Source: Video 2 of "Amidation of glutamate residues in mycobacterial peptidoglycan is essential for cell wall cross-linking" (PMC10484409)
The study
The authors examine the MurT-GatD enzyme complex, implicated in amidating D-glutamate in peptidoglycan (cell wall) precursors, using fluorescent wall probes, tagged proteins, gene knockdown and time-lapse microscopy in Mycobacterium smegmatis.

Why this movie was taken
To follow MurT in live cells alongside labelled cell wall. M. smegmatis mc2 155 carrying MurT-rseGFP (green) is grown in a microfluidic device in 7H9 medium and labelled for 30 min with TADA, a fluorescent D-amino acid incorporated into peptidoglycan (red). Green and red overlap appears yellow. Single merged panel, 100x objective, one frame every 10 min; printed clock in hours:minutes, 00:00 to 20:40. The scale bar is 5 µm in the matching figure, not stated for the movie. Whole-field colour tints are not explained in the paper and may be display scaling.

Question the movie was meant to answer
Where is MurT-rseGFP found in cells over time, and how does its position relate to the TADA-labelled wall?

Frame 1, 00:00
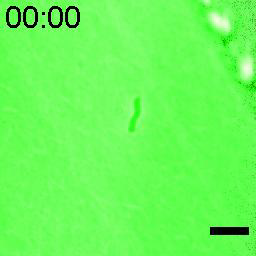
A single *Mycobacterium smegmatis* rod sits alone in the growth chamber, at the starting point of what could become a lineage. Mycobacteria are known to elongate by inserting new peptidoglycan near their poles, usually faster at the old pole, and to build a septum near midcell before dividing. Wall precursors are made in the cytoplasm and on the inner face of the membrane, then flipped outward and crosslinked. MurT works with GatD before that export: GatD frees ammonia from glutamine, and MurT uses it to amidate the D-glutamate of the precursor stem peptide, which favours later crosslinking.

The experiment asks whether MurT-rseGFP gathers where wall is being built. TADA marks peptidoglycan that took up the probe during its 30 min labelling; if no more is supplied, wall made later should be unlabelled and the mark should be diluted by growth.

For now the cell is intact, gently bent and roughly 4–5 µm long if the bar is 5 µm, with no visible constriction. It shows as a dark body against the field, so it is not evidence of MurT abundance: the whole-field tint hides any MurT pattern, and no distinct TADA-labelled pole or septum can be read. Growth cannot be judged from one frame.

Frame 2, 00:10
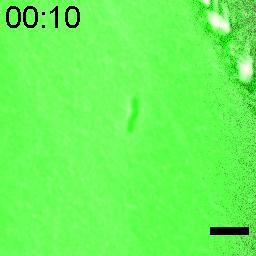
The rod shows no resolvable growth or division step over these 10 minutes: it stays a single, gently bent cell of about the same length, with no visible constriction. That does not mean wall synthesis has stopped. *M. smegmatis* typically doubles in roughly 3 hours in rich medium, so a growing cell this long would add only about 0.2 µm in this interval, too little to separate from blur at its ends. A cell still adjusting to the chamber would look the same, so only a longer run can tell slow polar elongation from lag.

The cell still shows mainly as a dark silhouette. MurT-rseGFP cannot be placed at the poles, along the sides or in the cytoplasm, and no TADA-labelled wall stands out. The changing grain near the chamber edge lies outside the cell and does not report MurT.

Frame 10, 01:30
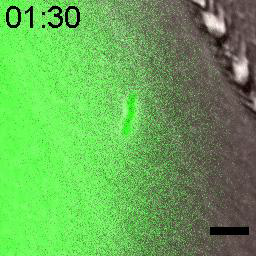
The rod is now elongating, which argues against a complete growth arrest. It has gone from about 4.4 to 5.2 µm over 80 minutes, if the bar is 5 µm. That is slower than a 3-hour doubling would give (about 6 µm), so the cell is probably still adjusting to the chamber, though blurred ends make the rate rough. The end farther from the bar may have advanced more, roughly 0.4 against 0.2 µm, as unequal polar growth would predict, but the difference is near the blur limit. No constriction is visible, so there is no sign of division yet.

As the background signal recedes, the cell stands out above its surroundings along its whole length. This is the first usable hint of MurT-rseGFP, and it fits enzyme spread through the cell body, where precursors are made, though autofluorescence could contribute. The signal looks saturated, so modest enrichment at poles or membrane could be hidden.

The TADA channel is not saturated here, yet the cell is no brighter in it than its surroundings. The wall therefore carries no detectable TADA, and the probe has probably not been supplied yet.

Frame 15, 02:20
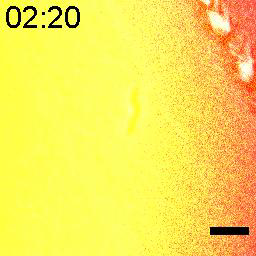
The cell has probably just been bathed in TADA. From 01:40 the TADA-channel signal jumps across the whole chamber, inside and outside the cell, and stays saturated through this frame. Before that, the wall carried no detectable label. A sudden rise everywhere fits free probe arriving with the medium, and other recordings in this study show a similar flood at nearly the same clock. Wall inserted during this time should take up the probe. MurT–TADA overlap here only reflects the flooded field, so it does not show colocalisation, and the diffuse MurT suggested at 01:30 cannot be checked.

The cell is still elongating, from about 5.2 to 5.7 µm over 50 minutes, if the bar is 5 µm. Allowing for drift, nearly all of that gain is at the pole farther from the bar, which strengthens the earlier hint of unequal growth. Mycobacteria typically grow faster at the old pole, so this is probably the old pole, although the birth division was not seen and blurred tips leave it uncertain.

The rod also bends more sharply near its middle. Local adhesion or confinement could make a lengthening cell curve this way; without visible constriction, the bend is not evidence of a septum.

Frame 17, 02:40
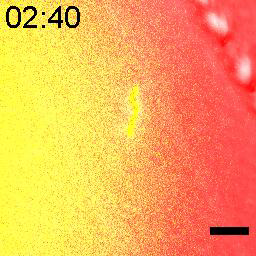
MurT-rseGFP again appears to extend through the whole cell, supporting the hint at 01:30. As the background signal recedes, the rod stands out from pole to pole, with no clear gap, midcell band or polar cap. This fits a cytoplasmic or membrane-associated enzyme available along the cell, rather than one confined to growing tips. The signal still looks saturated, so polar enrichment could be hidden, and autofluorescence could contribute. Because it emerges as the background falls, it is not evidence that the cell has made more MurT.

The cell measures about 6.2–6.3 µm, if the bar is 5 µm, against 5.7 µm 20 minutes ago. A 3-hour doubling would add about 0.5 µm, so continued growth is plausible, though sharper tips probably account for some of the gain. Both ends now reach farther over this interval, yet since 01:30 the pole farther from the bar has still gained most of the length, so unequal growth remains possible.

The chamber is still flooded in the TADA channel, so labelled wall cannot yet be separated from free probe. The cell keeps its bend without a visible constriction.

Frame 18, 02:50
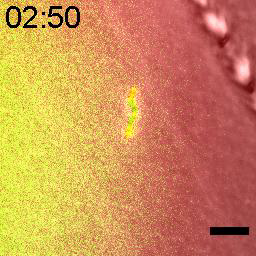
The cell now shows its first readable difference between poles and body. TADA is strong relative to MurT-rseGFP at both ends, most clearly at the end farther from the bar, while MurT dominates the stretches between. This fits the known polar insertion of peptidoglycan, with MurT supplying amidated precursors from the cell body. A weaker TADA rise near midcell, at the bend, is too close to the background to call. MurT is not excluded from the ends, since both signals overlap there.

The labelled tips fit the timing of the probe. TADA flooded the chamber from 01:40 and is only now clearing, so wall inserted at the tips in the last hour should carry label and little unlabelled wall should lie beyond it. Free probe leaving the medium uncovers this pattern, which need not have formed in these 10 minutes. The evenness at 02:40 was therefore partly saturation.

Length stays near 6.3 µm, if the bar is 5 µm, with no visible constriction.

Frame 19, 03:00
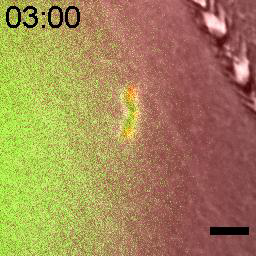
The cell keeps the same division between poles and body: TADA is strong relative to MurT-rseGFP at both ends, and MurT dominates the stretches between. Because this survives a clear drop in the surrounding TADA-channel signal, it more likely belongs to wall-bound label than to free probe. The TADA-rich stretch is slightly longer and stronger at the end farther from the bar, roughly 1.8 against 1.4 µm if the bar is 5 µm. Faster-growing old poles typically take up more probe, and this pole gained more length while the probe was present, so both modestly support the old-pole assignment, though uneven background could contribute.

A third, weaker patch of TADA is now readable near midcell, at the bend. Mycobacteria insert peptidoglycan across midcell before dividing, so septum assembly during the pulse is one explanation; labelled side wall is another.

The rod looks wider and slightly longer, about 6.5 µm, but its edges are softer, so focus probably explains some of this. No constriction is visible.

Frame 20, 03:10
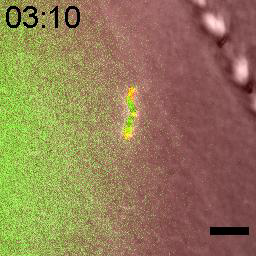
The cell is probably building a septum. TADA-labelled wall shows clearly as a narrow band near midcell, at the bend, flanked by two stretches where MurT-rseGFP dominates. The patch was already faintly present at 03:00, and sharper focus makes it clearer now. Mycobacteria insert peptidoglycan across midcell before dividing, and since the probe has just left the chamber, this band would mark septal wall made during the pulse. In another MurT-rseGFP cell of this study, a band with the same timing became the site where two new poles appeared. Here labelled side wall at the bend cannot be excluded, and no constriction is visible.

MurT remains along the body and overlaps TADA at midcell and both ends, which fits precursor amidation throughout the cell rather than only at insertion sites.

Length is about 6.5–6.7 µm, if the bar is 5 µm, slightly more than at 03:00. The end farther from the bar still has more TADA relative to MurT, although the two TADA-rich stretches differ little in extent.

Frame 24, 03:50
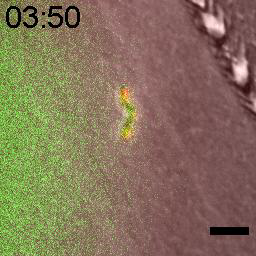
The cell bends more sharply near midcell while it goes on lengthening slowly. The half farther from the bar swings about 1 µm sideways at its tip over 40 minutes, while the bend and other end move little; contour length rises from about 6.6 to 7 µm, if the bar is 5 µm. Growth against local adhesion could cause this, as could unequal wall extension on the two sides of the bend. Mycobacterial daughters can snap into a V at separation, but that takes about 10 ms (PMC4999543), so this gradual bending is not snapping.

The midcell TADA band stays at the bend throughout these 40 minutes, softened now by focus. That persistence argues against noise and favours wall-bound label in a forming septum, though with no constriction, side wall remains possible.

MurT-rseGFP still extends along the body, while TADA is strongest relative to it near the ends, especially the one farther from the bar. Just beyond that end's labelled stretch, a short TADA-poor tip begins to show, as expected once new wall is added without probe. Both signals look weaker inside the cell; a focus shift or bleaching could explain this without enzyme loss.

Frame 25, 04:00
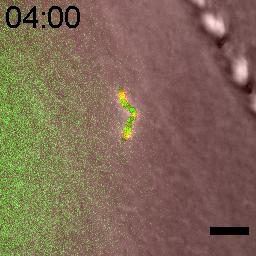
The cell now adds unlabelled wall at both poles. A short cap at each tip, about 0.3–0.4 µm if the bar is 5 µm, has little TADA and a faint MurT-rseGFP signal, and lies just beyond the TADA-rich stretch. The probe cleared from the chamber around 02:40–02:50, and the cell has since lengthened by roughly 1 µm. Two caps of this size account for much of that gain, so the label works as a time mark: labelled wall was made during the pulse, and the tips after it. A simple shift between channels would not move both caps outward, though tips out of focus could look similar.

MurT looks brighter and grainier along the body, including the bend. Because it returns with sharper focus, the weakening at 03:50 was probably optical.

TADA at midcell forms a narrow band crossing the rod at the bend, between two TADA-poor stretches. This favours a septum, although side wall at the bend is too close to separate. Contour length is now about 7.5 µm, part of the increase coming from focus, and the bend tightens slightly without a clear constriction.

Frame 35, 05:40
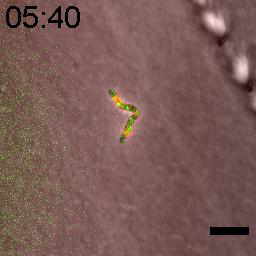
The cell is adding new wall at both poles, leaving the TADA-labelled wall behind. Each TADA-poor cap has grown from about 0.3–0.4 to 0.7–1.0 µm, if the bar is 5 µm, and the two TADA-rich stretches now lie inside the ends. This progressive lengthening, with sharp tips, makes the defocus explanation raised at 04:00 unlikely. The caps grow about equally, so the old-pole assignment loses support here.

MurT-rseGFP reaches into these new caps as well as along the body, in grainy patches. It is therefore present where wall is being added but not confined there; the patches are too close to the noise to call clusters.

Contour length rises from roughly 7.5 to 9 µm, about twice the starting length, and the two caps supply most of that gain. The end-to-end distance hardly changes while the bend tightens gradually toward a right angle, as expected if a lengthening rod is restrained, though a septal hinge is possible. TADA persists as a band at the bend, but no gap or clear constriction shows division.

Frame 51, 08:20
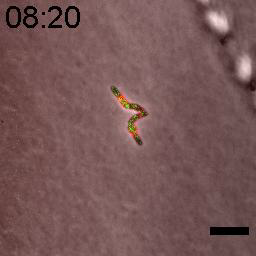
The cell has probably begun splitting into two daughters at the bend. Through 08:00 it lengthens while the bend tightens slowly. Then, within the single 10-minute step to 08:10, the bend folds to an acute, pointed angle, the half nearer the bar curves back on itself, and its tip swings about 1.8 µm if the bar is 5 µm; little changes by 08:20. Mycobacterial daughters hinge at a fractured septum in about 10 ms (PMC4999543), a speed these frames cannot show, but a jump between two steady shapes fits it. The fold lies at the TADA-labelled midcell band and leaves two near-equal arms, both favouring a septum. Buckling of a restrained rod remains possible, since no gap is visible.

Growth continues, from about 9 to 10.5–11 µm, slower than a 3-hour doubling. The two TADA-poor caps reach about 1.3–1.4 µm each, so neither pole is clearly faster. Since 04:00 each has gained roughly 0.2 µm per hour, below the 0.6 µm per hour reported for fast-growing M. smegmatis poles (PMC6978421). MurT-rseGFP still spans the body and these caps, dimmer in the newest wall, with no clear band at the bend.

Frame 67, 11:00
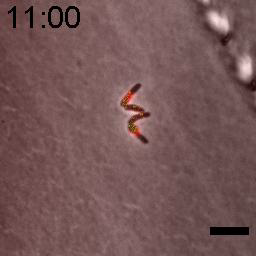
The two cell halves now look more like separate daughters, and the half farther from the bar has bent sharply at its own middle. Where the halves meet, a blunt TADA-poor nub projects about 0.5 µm past the fold, if the bar is 5 µm, and has lengthened gradually since about 08:40. This would fit a new pole growing after division, and strengthens the split proposed at 08:20, though no gap is resolved.

The second hinge forms abruptly: the outer segment barely moves until 09:30, stands upright by 09:40, folds over more slowly until about 10:20, then nearly holds. A second-round septum opening is likely, because the hinge lies near that daughter's centre and the swing is completed between two frames, but buckling against adhesion remains possible.

Growth is slow, to roughly 12.5 µm in all. Both outer caps are about 1.5 µm and stay TADA-poor, while the labelled stretches stay behind them, as expected for polar insertion. MurT-rseGFP falls to near background in these caps and also dims in the older body, by about two thirds overall since 08:20. Another MurT-rseGFP cell in this study dims similarly over the same hours, so shared dilution, bleaching or display limits are more likely than depletion from these caps alone.

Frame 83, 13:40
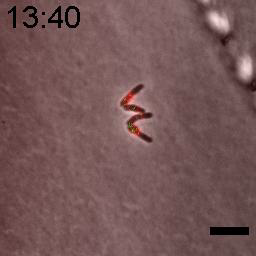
The two daughters keep growing slowly, and their separation looks more convincing. The TADA-poor nub now reaches about 1 µm past the fold, if the bar is 5 µm. It continues from the half nearer the bar, while the other half ends bluntly against its side, as expected if the nub is a new pole growing after division; no clear gap is resolved. The nub advances by only about 0.1 µm per hour, close to the slow phase reported for newborn M. smegmatis poles, although that phase usually lasts about 3 hours (PMC6978421).

Total length rises gradually from about 12.5 to 13.5–14 µm over 2 h 40 min, far slower than a 3-hour doubling. The outer caps lengthen slightly and the TADA-rich stretches stay behind them. The hinge formed around 09:40 closes only a little. The half nearer the bar also folds tighter, but its rounded bend shows no separation.

MurT-rseGFP keeps fading through this interval, by roughly 40%, and another MurT-rseGFP cell in this study fades over the same hours. The loss of displayed signal is therefore real but probably shared, through bleaching, dilution or changing conditions. The lower display limit also clips faint signal, so absence from the caps does not by itself show that enzyme is excluded from them.

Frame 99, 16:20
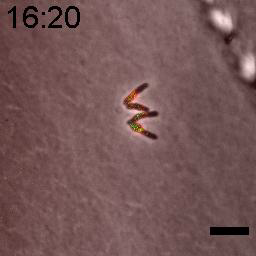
The half nearer the bar may be beginning its own split. Its rounded bend narrows gradually from about 14:20, is pointed by roughly 14:50, and becomes a sharp V by 16:20. Unlike the folds at 08:10 and 09:40 there is no sudden swing, so slow buckling fits the sharpening as well as a yielding septum does. The better sign of division is the vertex itself, which pushes outward by about 0.3 µm, if the bar is 5 µm, as a small TADA-poor tip; the two nearly equal arms also fit, although no gap is resolved. The other half hinged around 09:40, about five hours earlier. If both are divisions, the sisters differ in timing, as asymmetric mycobacterial growth and division could produce.

Growth remains slow, to roughly 14–14.5 µm in all, mostly in the half nearer the bar. Its nub advances by nearly 0.4 µm and stays TADA-poor.

MurT-rseGFP grains brighten from about 14:40 beside the bend of the half nearer the bar, then appear along both halves by 16:20. Another MurT-rseGFP cell in this study brightens over the same hours, so a shared change in imaging or medium is a likely cause. MurT overlaps the older TADA-labelled wall and remains scarce in the unlabelled caps, so it does not simply track sites of new wall.

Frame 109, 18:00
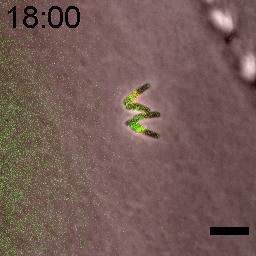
The daughters have not clearly made more MurT. MurT-rseGFP roughly triples or more in displayed strength in both halves between 16:20 and 18:00, beside the hinge of the half nearer the bar first. The rise begins before the cell-free background brightens at about 17:40, so background alone does not explain it. However, another MurT-rseGFP cell in this study rises along nearly the same course at the same clock. A shared change in imaging, or in the medium both cells receive, is more likely than a private change in this lineage, although a common increase in enzyme cannot be excluded.

The stronger signal does show MurT grains in the nub and, sparsely, in the outer caps. Their earlier scarcity was therefore partly a display threshold. MurT remains strongest in older, TADA-labelled stretches and drops where the outer caps begin. A freely mixing enzyme should not respect that boundary, so restricted movement, an unseen septum or TADA bleed-through are possible.

Growth continues slowly: the nub, near outer tip and vertex each advance by about 0.2 µm, if the bar is 5 µm, and the far tip by about 0.1 µm, near the blur limit. The projecting TADA-poor vertex modestly supports the proposed split of the half nearer the bar, but no gap appears.

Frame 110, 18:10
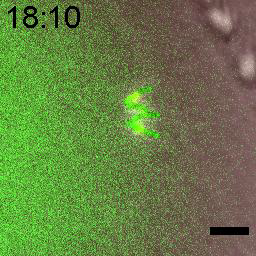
MurT-rseGFP now appears throughout both daughters, including the outer caps and the nub, so enzyme is probably available beside new wall as well as old. Signal fills these TADA-poor regions almost evenly, which TADA bleed-through cannot explain, though autofluorescence could contribute. This corrects the boundary at the caps described at 18:00: it was at least partly a display threshold, so restricted movement or an unseen septum is no longer needed to explain it. The cells have probably not made this much MurT in 10 minutes. Cell-free background rises sharply too, and another MurT-rseGFP recording in this study jumps at the same clock, so the cause is shared by separate fields rather than belonging to this lineage. Saturation could now hide real differences along the cell.

TADA overlap stays in the two older stretches, one in each daughter, and does not extend into the caps or nub. That still fits labelled wall left behind by polar growth. The daughters keep their folded shape; softer focus and a small shift of the whole field account for the tip movements, and no growth or new separation can be resolved.

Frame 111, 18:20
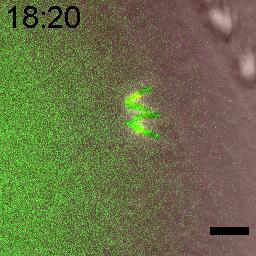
MurT-rseGFP still extends through both daughters and into the outer caps and nub, so enzyme is probably available beside the newest wall. The signal stays there while the cell-free background falls, which makes it more likely to belong to the cells, though autofluorescence remains possible. With less background, the caps and nub look dimmer than the older body and hinges, so the near-even filling described at 18:10 was partly saturation. MurT may be somewhat sparser near growing ends, but a thinner or slightly defocused tip would also look dimmer. Bleed-through from TADA cannot be the whole cause, since MurT is also strong in parts of the inner arms with little TADA.

TADA overlap keeps to the same two older stretches and the caps remain unlabelled, as expected if labelled wall stays put while poles extend. The folds and tips hold their positions, so neither growth nor further separation can be resolved in these 10 minutes.

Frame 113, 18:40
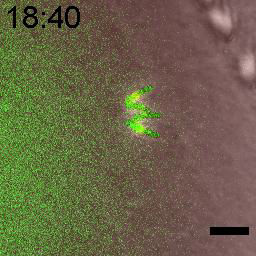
The daughters show no resolvable growth or further separation over these 20 minutes. At their recent rate, a few tenths of a micrometre per hour if the bar is 5 µm, they would add only about 0.1 µm, so this does not indicate arrest. The folds hold, and the small tip at the vertex of the half nearer the bar remains without a visible gap, leaving its proposed split unconfirmed.

MurT-rseGFP stays in the outer caps and nub while the cell-free background falls further, strengthening the case that this signal comes from the cells, though autofluorescence is still possible. It looks more broken and dimmer there than in the older body, but falling display levels would also do this, so enzyme loss is not implied. No MurT band marks either hinge, and TADA overlap keeps to the same two older stretches, consistent with an enzyme spread through the cell rather than confined to sites of new wall.

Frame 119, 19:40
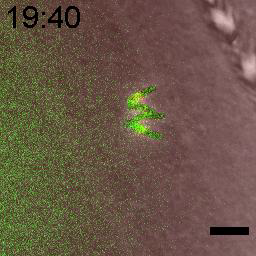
The half nearer the bar is probably extending a pole from its vertex. Allowing for a sideways drift of about 0.3 µm that the whole field shares, the small vertex tip has moved outward by roughly 0.25 µm, against the drift, if the bar is 5 µm. That is only slightly above the scatter between frames, but it continues the outward push seen since about 14:40. A passive kink under compression could sharpen, but would less readily push out a tip while the arms keep their shape. The nub and outer tips show no advance that can be separated from blur. No gap separates the arms, so separation remains inferred.

MurT-rseGFP persists in the nub, vertex tip and outer caps, at roughly half its strength in the older body, so the enzyme is probably present where these poles are extending. It becomes grainier and dimmer along both daughters as the cell-free background falls, so this probably reflects display or bleaching rather than enzyme loss. TADA overlap remains in the older stretches, though weaker relative to MurT in the half nearer the bar, and does not enter the new tips.

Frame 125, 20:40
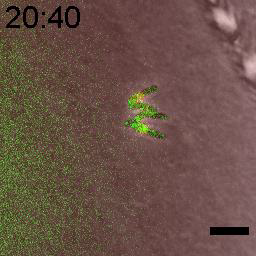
The half nearer the bar is probably still extending a pole from its vertex. While the field drifts about 0.2 µm, the vertex tip does not follow, a net advance of roughly 0.2 µm if the bar is 5 µm, and the nub gains about 0.3 µm beyond the drift. The tip now looks continuous with the outer arm, and the inner arm meets that arm's side, the arrangement seen earlier at the nub. This strengthens the proposed split, though no gap is resolved. The outer tips do not clearly outpace the drift.

MurT-rseGFP thins to scattered grains in the caps, nub and vertex tip as the background falls, and stays strongest in older body. TADA gains relative to MurT beside the other half's hinge, probably because the MurT signal is dropping rather than because new label is arriving.

Overall, MurT appears spread through the cells, including growing poles, without a persistent polar cap or septal band, while TADA-labelled wall stays behind. Membrane and cytoplasm cannot be separated here.

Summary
*M. smegmatis* elongates by adding peptidoglycan near its poles and divides by building a septum. MurT-GatD amidates wall precursors inside the cell before export and crosslinking. Here one rod grew from about 4.4 to roughly 14.5–15 µm in total contour by 20:40, if the bar is 5 µm. TADA probably reached the cell from 01:40, when its signal flooded the chamber, and cleared around 02:40–02:50; no label was detectable before. Wall labelled in that pulse then showed at both ends, and at midcell by 03:00. TADA-poor caps of 0.3–0.4 µm appeared beyond it at 04:00, reached 0.7–1.0 µm by 05:40 and about 1.5 µm by 11:00, while the label stayed behind, as expected for polar growth.

The rod bent progressively, then folded sharply at the labelled midcell band between 08:00 and 08:10, probably as its septum opened. A TADA-poor nub, probably a new pole, grew past this fold from about 08:40. The half farther from the bar hinged abruptly between 09:30 and 09:40. The half nearer the bar sharpened gradually from about 14:20 and pushed out a vertex tip. No gap was resolved, so all these separations are inferred. MurT-rseGFP appeared along the cells wherever it could be read.

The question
Partly answered. MurT-rseGFP extends through the cell body (02:50, 05:40) and is weaker but present in the TADA-poor caps and new tips, at about half its body strength between 18:20 and 19:40. It overlaps TADA at the ends and midcell just after labelling, when that label marks recent synthesis, but is equally strong between them, and forms no persistent polar cap or septal band. It is therefore probably available at growing poles, but does not visibly concentrate there. Brightness does not measure enzyme level: the signal faded from about 06:40 to 14:20, rose from about 14:40 and jumped at 18:10, and another MurT-rseGFP cell in this study followed nearly the same course at the same clock. Saturation, display clipping and possible autofluorescence limit the comparison, and membrane cannot be separated from cytoplasm. Later in the movie TADA marks old wall, so overlap with active insertion cannot be followed.

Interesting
1. MurT is strongest in older, TADA-labelled stretches and drops near the outer caps (18:00, 20:40). Enzyme could be held in a membrane domain; in *M. smegmatis*, lipid II synthesis occupies a domain distinct from sites of wall assembly (PMC7864634). An unseen septum could also hold it. Confidence is low, since 18:10 showed a partial display threshold. Raw single-channel images, a free-GFP strain, single-label controls and FRAP across the boundary would test it.

2. The two halves bend at their middles about five hours apart, one abruptly and one gradually. Sisters may differ in inherited pole age or division timing, as known in mycobacteria. The timing difference is clear, but division as its cause is only moderately likely, especially for the gradual one, and this is one lineage. A septum marker such as Wag31 or FtsZ, a membrane dye and many lineages would test it.

3. The lineage only about triples its length in 20 hours, and the MurT-rseGFP cell in Video 1 also grows slowly, whereas the cell in Video 3, whose strain is not stated here, becomes a colony of many cells by the same clock. Light damage, the chamber, the probes or an imperfect MurT fusion could contribute. Slow growth is well supported; its cause is unknown. Untagged, unlabelled and low-light controls in the same device would separate these causes.

